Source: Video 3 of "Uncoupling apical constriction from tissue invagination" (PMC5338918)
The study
The salivary gland starts as a flat sheet of polarized epithelial cells on the embryo surface and becomes an elongated tube. The authors use fixed and live imaging, mutants and overexpression to ask what apical constriction (shrinking of the cells' apical surfaces) and actomyosin contribute to this.

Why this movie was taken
It follows one late-stage gland in a living embryo overexpressing Myr-Wasp, a myristoylated, membrane-tethered form of Wasp, an activator of the actin-nucleating Arp2/3 complex. The methods list UAS-Myr-Wasp-GFP driven in the salivary gland by fkh-Gal4, so the green signal should be this GFP-tagged protein in gland cells; the caption does not name the fluorophore. Single panel; each image is a stack of two confocal sections. Frames are stated to be 5 s apart; the printed clock runs from 0 to 2 h. The sample was re-centred at 38:30, so a jump in position then is not biological. Scale bar 20 µm.

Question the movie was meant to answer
How do the shape and position of a late-stage salivary gland behave over time when membrane-tethered Wasp is overexpressed?

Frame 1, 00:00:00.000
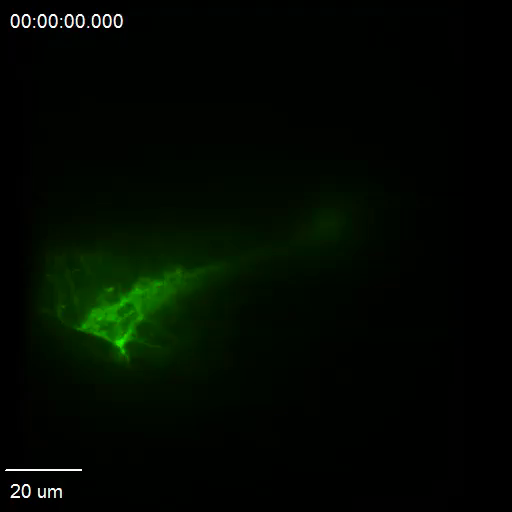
The Drosophila salivary gland is a single-layered epithelial tube whose polarized cells face a lumen apically and neighbouring tissues basally. It normally forms when placode cells constrict their apices through actomyosin contraction and fold inward. Post-mitotic cells keep internalizing and rearranging as the tube elongates, and in wild-type embryos its leading cells crawl along surrounding mesoderm. Wasp activates Arp2/3, which nucleates branched actin. Tethering Wasp to membranes in gland cells therefore tests whether a late gland can hold its shape and position when actin assembly is driven excessively or in the wrong places.

At the start, the gland is already internalized and elongated but looks irregular rather than smoothly tubular. Myr-Wasp is concentrated in a ragged wedge roughly 35 µm long, which tapers into a faint strand leading to a dim patch, probably more of the gland outside the two imaged sections. Within the wedge, signal-rich membranes surround darker, cell-scale or smaller spaces, which could be cell interiors or gaps. Its broad end is drawn into sharp corners, with thin processes reaching about 10 µm into surrounding tissue. These could be actin-driven basal protrusions, or membrane stretched between attachment points; a single frame cannot separate them, nor show which end is leading.

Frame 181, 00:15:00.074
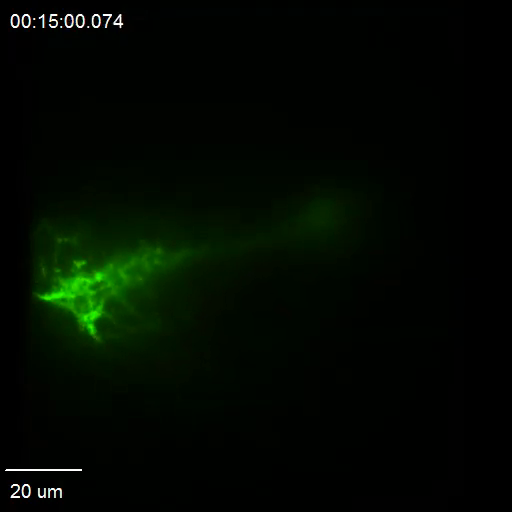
The broad end of the gland moves away from the dim patch, its lower corner travelling about 10 µm and the near part of the strand about 8 µm, while the patch shifts only about 3 µm the same way. Some of this is probably whole-embryo or tissue drift, but the difference suggests the gland is also stretching, mostly between the strand and the patch. The broad end may be the leading one: in wild-type glands the distal cells lead, extending basal protrusions onto the mesoderm [PMC3711039]. Here its cells could be crawling or being pulled by neighbouring tissue.

The corners persist, joined by an inward-curving, Myr-Wasp-rich edge. That shape fits a membrane or actin cable under tension between two anchored points, though tension is not measured here. The far corner reaches the limit of the imaged field by about 13 min, so its shape beyond there is unknown. Fine processes beside the corners change or fade within minutes, compatible with unstable, actin-driven basal protrusions. Between about 6 and 13 min the meshwork fades and the smooth edge stands out, then the meshwork returns, more open and clumpy. The dim patch does not fade with it, so the broad end is probably moving through the two imaged sections rather than losing and regaining Wasp.

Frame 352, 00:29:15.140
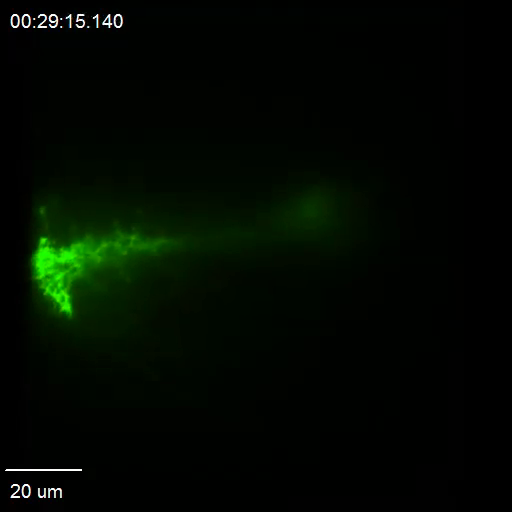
The broad end of the gland keeps travelling away from the dim patch. Its lower corner moves about 8-10 µm and the strand 7-8 µm, while the patch moves about 3 µm the same way, which again suggests stretch or local deformation on top of drift. The intervening part of the gland becomes narrower and straighter, as it might if pulled lengthwise, although tilting out of the two imaged sections could look similar.

The broad end runs out of the imaged field, so the loss of its sharp leading spike by about 20 min cannot be read as real blunting. Elsewhere it alternates between two appearances: a clumpy Myr-Wasp-rich meshwork until about 21 min, a dimmer interior with a smooth, nearly straight outer edge at about 22-26 min, then meshwork again. The same pair appeared before 15 min. The edge is therefore probably a lasting structure that the two sections reach only at some depths, and the meshwork a more superficial view of folded or crowded membranes. Excess Arp2/3-driven actin could shape those membranes, but actin is not imaged here. The final flat outer face lies at the field limit, so some gland is cut off there and its apparent compaction is not reliable evidence of contraction.

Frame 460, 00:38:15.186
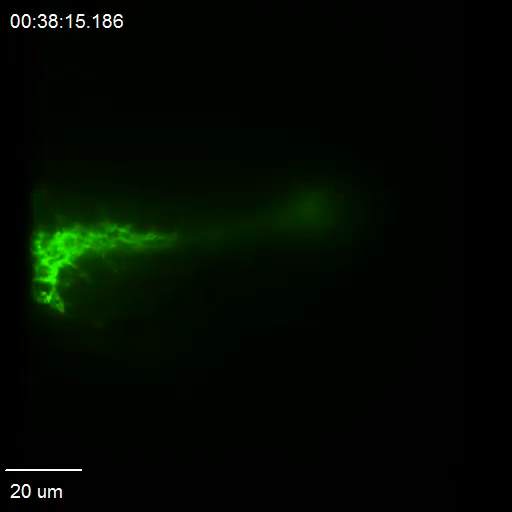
The gland keeps travelling in the same direction, only a little more slowly, while it remodels. Membranes in its lower part and middle move 4-5 µm in 9 min, about 0.5 µm per minute, and the strand nearly 4 µm. The very tip of the lower corner moves only 2-3 µm and is drawn into a thin point, while the dim patch moves less than 1 µm. The gland is therefore still moving away from the patch, with its trailing tip perhaps held back by an attachment.

The lower part of the broad end opens from a compact meshwork into thinner Myr-Wasp-rich walls. From about 32 min, they enclose a dark space roughly 5 µm across, clearest at 35-37 min, with small puncta in or beside it, and this space travels with the surrounding membranes. It could be a cell interior coming into section, a large vacuole or a gap between loosened cells; a lumen cannot be assumed without an apical marker. The puncta may be vesicles or membrane folds.

The inner edge curves inward again as fine processes extend from it, while the opposite corner's thin process fades near the imaged limit. This fits labile attachments and protrusions, perhaps driven by Arp2/3 actin.

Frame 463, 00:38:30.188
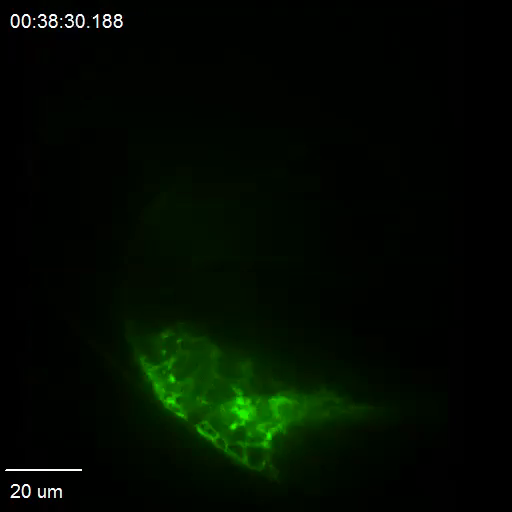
The gland itself probably changes little in these 15 s; re-centring exposes tissue that was previously cut off. The tapering strand and lower corner are displaced together by roughly 70 µm, so this is not migration, and the dim patch now lies outside the field. About 30 µm more of the broad end becomes visible, which corrects the earlier picture of a compact, flat-faced end: the gland had continued well beyond the imaged limit.

The broad end has a smooth, curved outer face, more than 40 µm long, probably pressed against a neighbouring tissue or the embryo's edge. Along its lower part, Myr-Wasp outlines a row of closed compartments a few micrometres wide. The dark space seen earlier appears to belong to this row, favouring cell interiors or vacuoles over a single tear. Farther in, bright clumps border a large, diffuse region, perhaps out-of-focus cells or cytoplasm. Myr-Wasp is thus uneven, with no clear orderly tube or lumen in this section.

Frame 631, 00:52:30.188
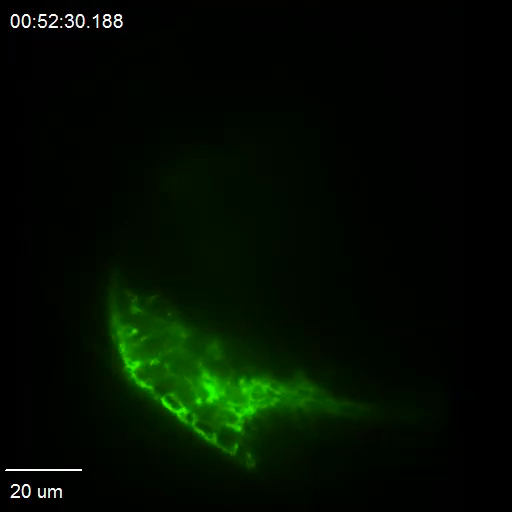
The gland continues to travel, its broad end sliding along the curved boundary at a fairly steady pace. The first large compartment behind the outer face moves about 11 µm in 14 min, the outer face near the front about 13 µm and the far tip about 12 µm, but the lower corner and the near part of the strand only about 8 µm. The front therefore outpaces the rear, so the gland is probably stretching along the boundary as well as drifting. The lower outer face stays on one line while its cells pass along it, as if the tissue is guided by a fixed surface. Without labelled neighbours, active crawling cannot be separated from being carried or pulled by surrounding tissue.

Cell contacts hold together while this happens. The compartments travel as a row, which makes them lasting structures such as cells or vacuoles, not tears, and the leading one becomes rounder. Farther ahead, Myr-Wasp marks thin walls running inward from an increasingly continuous outer rim, resembling lateral membranes of columnar cells on their basal face. Some epithelial order therefore probably survives, more than I suggested earlier, although still without an identifiable lumen.

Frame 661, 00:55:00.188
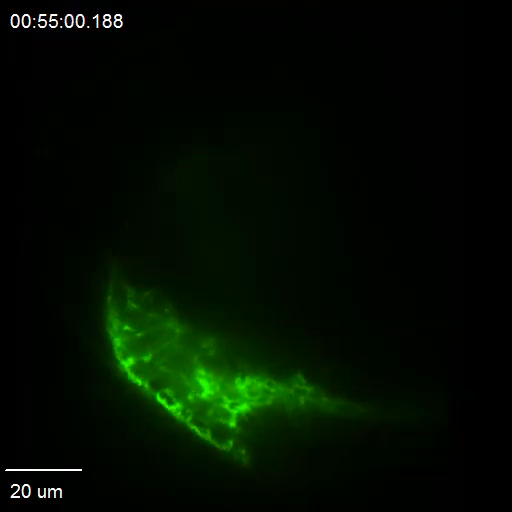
The gland keeps sliding along the curved boundary, its broad end now moving more nearly as one piece. In 2.5 min, the lead compartment moves about 1.5 µm, and the bright internal clump, the nearby outer face and the lower corner about 2 µm each. The strand does less, about 1.4 µm near the broad end and 0.7 µm farther back, so the gland is probably still being drawn out where it narrows, although differences this small are near the measurement limit. Shared movement within the broad end fits tissue being carried or pulled as a unit, but does not exclude collective crawling.

The cells keep their neighbours: the row of compartments stays in order, and thin Myr-Wasp-marked walls still run inward from the outer rim. This supports coherent, probably columnar epithelium, still without a recognizable lumen. The lead compartment's rim becomes more ragged, while clumpy membrane appears more distinctly where the gland narrows into the strand. The latter could be local membrane remodelling, or folds moving into the imaged sections.

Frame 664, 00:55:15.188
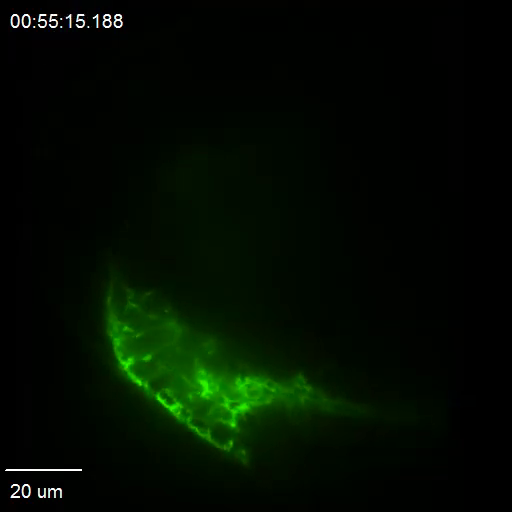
The gland does not visibly change over these 15 s. At its recent pace of roughly 0.6 µm per minute it would advance only about 0.15 µm, too little to see, so its apparent stillness does not mean that the slide has stopped. It does show that no sudden jump or recoil occurs here: the lower corner, the lead compartment and the clumps near the strand keep their positions relative to one another.

The cell-scale compartments remain closed and in order along the outer rim, and the thin Myr-Wasp-marked walls stay attached to it, so the epithelium is still holding together. Small differences in how sharply the walls and the internal clump appear are probably slight focus changes rather than Wasp moving. Any remodelling driven by Arp2/3 actin is therefore too small or too slow to resolve here, and slow contraction or crawling cannot be excluded.

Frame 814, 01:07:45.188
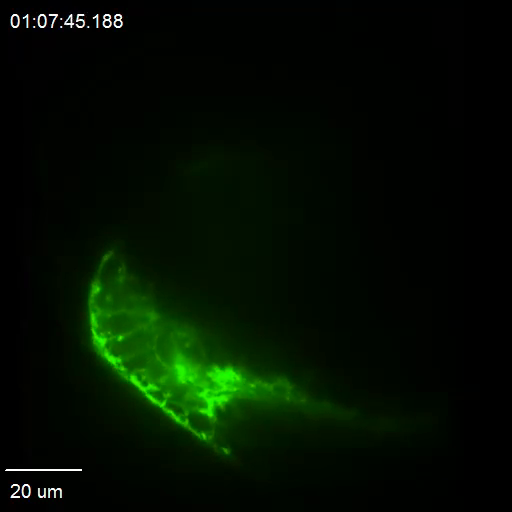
The gland keeps sliding along the curved boundary, and its front still outpaces its rear. In 12.5 min, the outer face near the front and the compartment that led the row advance about 9 µm, the internal clump about 7 µm, and the large compartment beside the lower corner and the junction with the strand about 6 µm. The pointed tip behind that compartment and the strand move only about 4-5 µm. The tissue is therefore still stretching, by a few micrometres along its length. Carriage, pulling by tissue ahead and collective crawling by leading cells all remain possible.

The trailing tip changes shape as it falls behind: from a broad, Myr-Wasp-lined point it thins to a small bright end on a faint stalk, as if membrane there is still attached to something outside.

Ahead, Myr-Wasp increasingly resolves a continuous, presumably basal, rim and several long walls running inward, consistent with intact columnar cells. The small compartments toward the lower corner narrow or become ragged while the large one persists. Since many are smaller than the cells ahead, some are more likely vacuoles or basal membrane folds than whole cells.

Myr-Wasp-rich membrane becomes denser and brighter where the gland narrows into the strand, especially after 01:03. This suggests membrane crowding or folding there, although a focus shift could contribute; constriction is not demonstrated.

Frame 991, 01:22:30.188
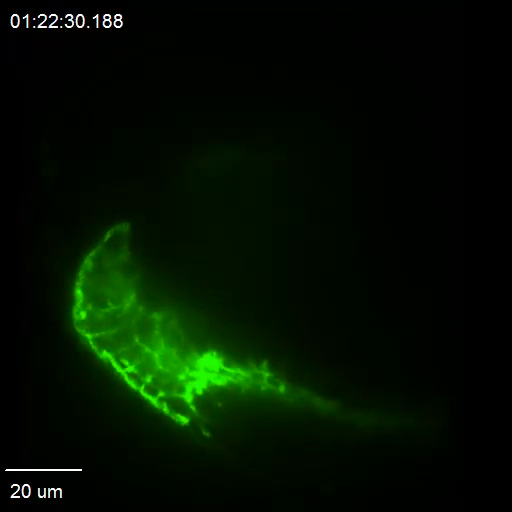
The gland keeps sliding along the curved boundary at about 0.5 µm per minute, now with less stretching, and bends around it. In roughly 15 min, the lower corner, the membrane-rich junction and the strand all advance about 7 µm, and the outer face ahead about 8 µm. The far tip moves about 8 µm but turns inward along the curve, so surrounding tissue is probably guiding its path. A faint, separate glow farther around the same curve, perhaps gut or yolk, shifts about 5 µm in the same sense. Neighbouring tissue may therefore be moving too, which favours some shared carriage but does not exclude crawling.

Long lateral walls remain anchored to the outer rim, so the columnar cells still hold together. Deeper inside, the diffuse clump gives way to a branching line of Myr-Wasp. This could be cell contacts or apical membranes around a collapsed lumen, or simply a different plane coming into section.

Behind the lower corner, the old pointed tip fades by about 01:13, and from about 01:10 a new thin process appears beside it. Its outer end moves only 2-3 µm, so it may be a retraction fibre. The large compartment seems to lose its rear wall after about 01:17. Short spikes persist on the strand, compatible with Arp2/3-driven protrusions or membrane folds. The dense junction also persists, making local membrane crowding more likely than a brief focus change.

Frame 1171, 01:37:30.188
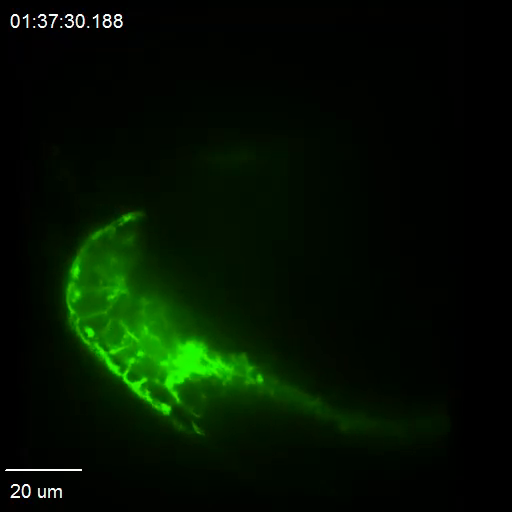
The gland keeps sliding along the curved boundary at about 0.4 µm per minute. The lower corner, the membrane-dense junction and the beads on the strand all move roughly 5-7 µm, while the far tip curls about 5 µm farther inward. The trailing process behaves differently: its outer end moves only 1-2 µm, while faint filaments now span the space behind the corner. This strengthens the retraction-fibre idea, with membrane probably still attached to surrounding tissue. It also shows the gland moving relative to something there, although not whether it crawls or is pulled.

Lateral walls grow clearer, and several lead from the outer rim toward a brightening inner clump, which may be apical membrane; no open lumen is visible. From about 01:27, a round, Myr-Wasp-rich body 2-3 µm across becomes prominent just inside the rim and stays with it, looking briefly ring-like near 01:35. It could be an internalized vesicle or a membrane fold. The junction becomes brighter and more solid, suggesting further membrane crowding, though focus may contribute.

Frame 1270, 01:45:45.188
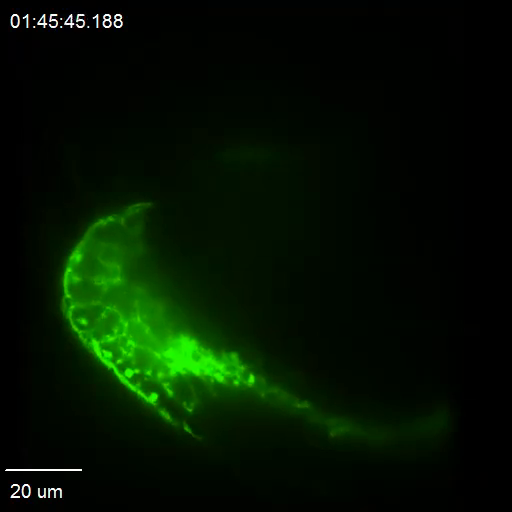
The gland keeps sliding along its boundary while the membranes near its rear corner break up into rounder pieces. The corner advances 4-5 µm in just over 8 min, the outer face ahead 3-4.5 µm, and the round Myr-Wasp body and curling far tip about 3 µm, but the dense junction and beads on the strand only about 2 µm. The outer layer is thus moving ahead of the inner junction and strand, so the gland is shearing or stretching there rather than moving as one. The trailing process's outer end stays within about 1 µm, so the thread lengthens to about 16 µm, further supporting a retraction fibre still attached to something outside.

From about 01:40, the short walls in the row just ahead of the corner give way to Myr-Wasp-rich puncta 1-2 µm across. Probably membrane is being folded or internalized, possibly with Arp2/3 actin, although the sections may instead be cutting the walls differently. The large round body dims, so it need not be a stable organelle. Farther ahead, closed cell outlines and the outer rim persist: this remodelling is local, not general collapse. The junction becomes more granular, which weakens the idea of steadily increasing crowding there.

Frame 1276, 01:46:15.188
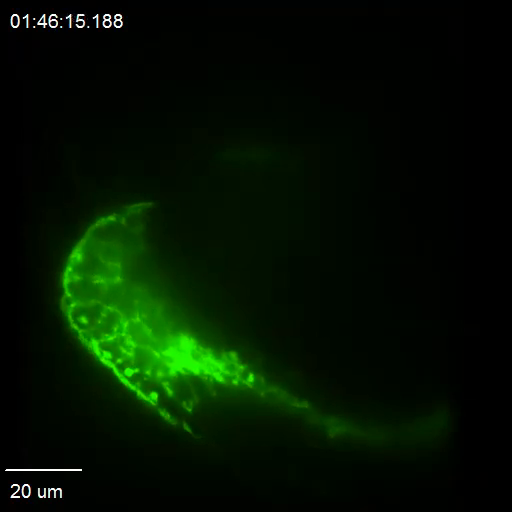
The gland holds its arrangement over these 30 s. At the rear corner's recent pace of about 0.5 µm per minute it would advance only about 0.25 µm; landmarks across the gland shift by about that much, near the limit of measurement, so the slide is probably continuing. No recoil follows, and the trailing thread keeps its length and outer end, so its probable attachment has not let go.

The Myr-Wasp-rich puncta ahead of the corner stay in place along the rim, neither visibly merging nor travelling. That fits membrane folds or slow, tethered vesicles better than freely moving ones, and suggests that the recent breakup of the walls unfolds over minutes. Farther ahead, one rounded cell outline looks more beaded while a neighbouring branched contact stays distinct. This could be early local membrane remodelling, but a slight focus shift would look the same. The outer rim and lateral walls remain continuous with each other, so the epithelium is still intact there.

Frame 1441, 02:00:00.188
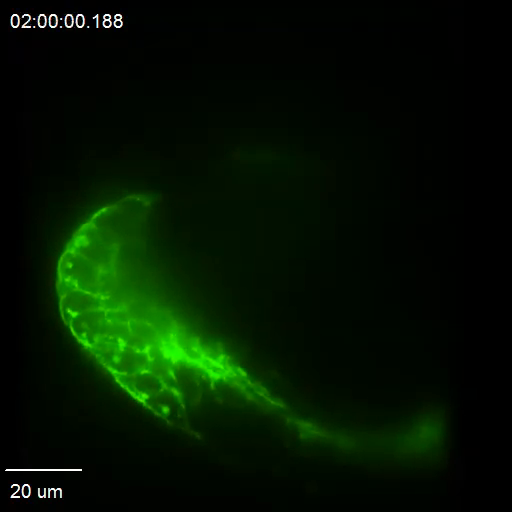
The gland's strand now catches up with a slowing front. Membranes along the outer face still slide about 5 µm in nearly 14 min, and the junction and strand beads about 4 µm, but the far tip advances only 2-3 µm. Bright spots farther back on the strand move roughly 6-7 µm toward the broad end, so the intervening tissue is probably shortening or gathering. A swollen, diffuse part of the gland brightens strongly and enters view at the strand's far end, especially after about 01:50, probably the gland's rear being drawn along. Meanwhile the membrane-dense junction loosens into lengthwise streaks of Myr-Wasp, which fits membranes aligning along the tube, or a different plane of it.

Near the rear corner, two Myr-Wasp-rich bodies become prominent around 01:55. The one on the trailing edge fades while the one at the corner shrinks but remains, and by 02:00 closed compartments with thin walls largely replace the puncta. The earlier breakup of walls was therefore reversible remodelling or a change of section, not lasting loss of membrane. Those walls taper to the trailing thread's outer end, which barely moves, supporting a persistent attachment.

Farther ahead, long lateral walls sharpen. The gland ends the movie as a curved, coherent epithelium with unstable edges and no recognizable open lumen in these sections.

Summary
The salivary gland is an epithelial tube whose cells must hold together while it is positioned among other tissues. Here its membranes carry Myr-Wasp, expected to drive extra branched actin through Arp2/3. Between 0 and 38 min, the gland's broad end moves away from a dim patch faster than the patch follows, at about 0.5-0.7 µm per minute without a pause, suggesting stretch, while its fine processes change within minutes. Re-centring at 38:30 then reveals that the broad end is larger than it had seemed, with a smooth, curved outer face. From then on, it slides along a curved boundary, at roughly 0.6-1 µm per minute at first and 0.2-0.4 µm per minute over most of it by the end. Its front outpaces its rear until about 01:08, and its far tip curls inward while a trailing thread remains behind. Long lateral walls, joined to a presumably basal rim, become clear, so the cells stay together. After about 01:46 the far tip slows and the strand catches up. Walls near the rear corner break into puncta at about 01:40-01:46, but closed compartments are present again by 02:00. Total Myr-Wasp signal in view more than doubles after 38:30, through protein accumulation, more gland entering the sections, or both. No open lumen is recognizable.

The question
The movie answers the question partly. With Myr-Wasp overexpressed, this late gland neither stays still nor falls apart: it shifts tens of micrometres, stretches, bends into a crescent with a tapering strand, and keeps remodelling its edges. The 00:00 and 38:15 frames show early displacement, although part of the gland is cut off and some apparent reshaping comes from changes of section. The 00:55, 01:37 and 02:00 frames show continued sliding, curling and intact epithelium. The 38:30 jump is not migration. With one gland, no wild-type comparison, no labelled neighbours and two sections, the movie cannot show that Myr-Wasp causes this behaviour, or separate crawling from carriage by surrounding tissue. Wild-type glands also migrate collectively, led by distal cells with basal protrusions [PMC3711039], so movement alone is not abnormal.

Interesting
The trailing thread's outer end moves only a few micrometres while the rear corner advances much farther (about 01:10-02:00). It may be a retraction fibre attached to surrounding tissue. I am moderately confident. Labelling integrin and neighbouring cells, then cutting the thread with a laser, would test attachment and tension.

Myr-Wasp-rich walls near the rear corner turn into puncta, then compartments reappear (01:40-02:00). This could be reversible membrane folding or internalization driven by Arp2/3, but a change of section is nearly as likely. Fast full-depth imaging with actin and endosome markers, plus Arp2/3 inhibition, would distinguish these.

Two faint structures hint at shared movement. A separate glow farther around the curve, perhaps gut or yolk, shifts roughly 30 µm in the same sense as the far tip between 38:30 and 02:00. A swollen patch also enters at the strand's far end late in the movie, probably the patch lost at re-centring. If so, part of the movement belongs to surrounding tissue or the whole embryo, although the nearly fixed thread shows that not everything moves together. My confidence is low to moderate. Wide-field tracking of the gland against labelled mesoderm, in Myr-Wasp and control embryos, would measure this.

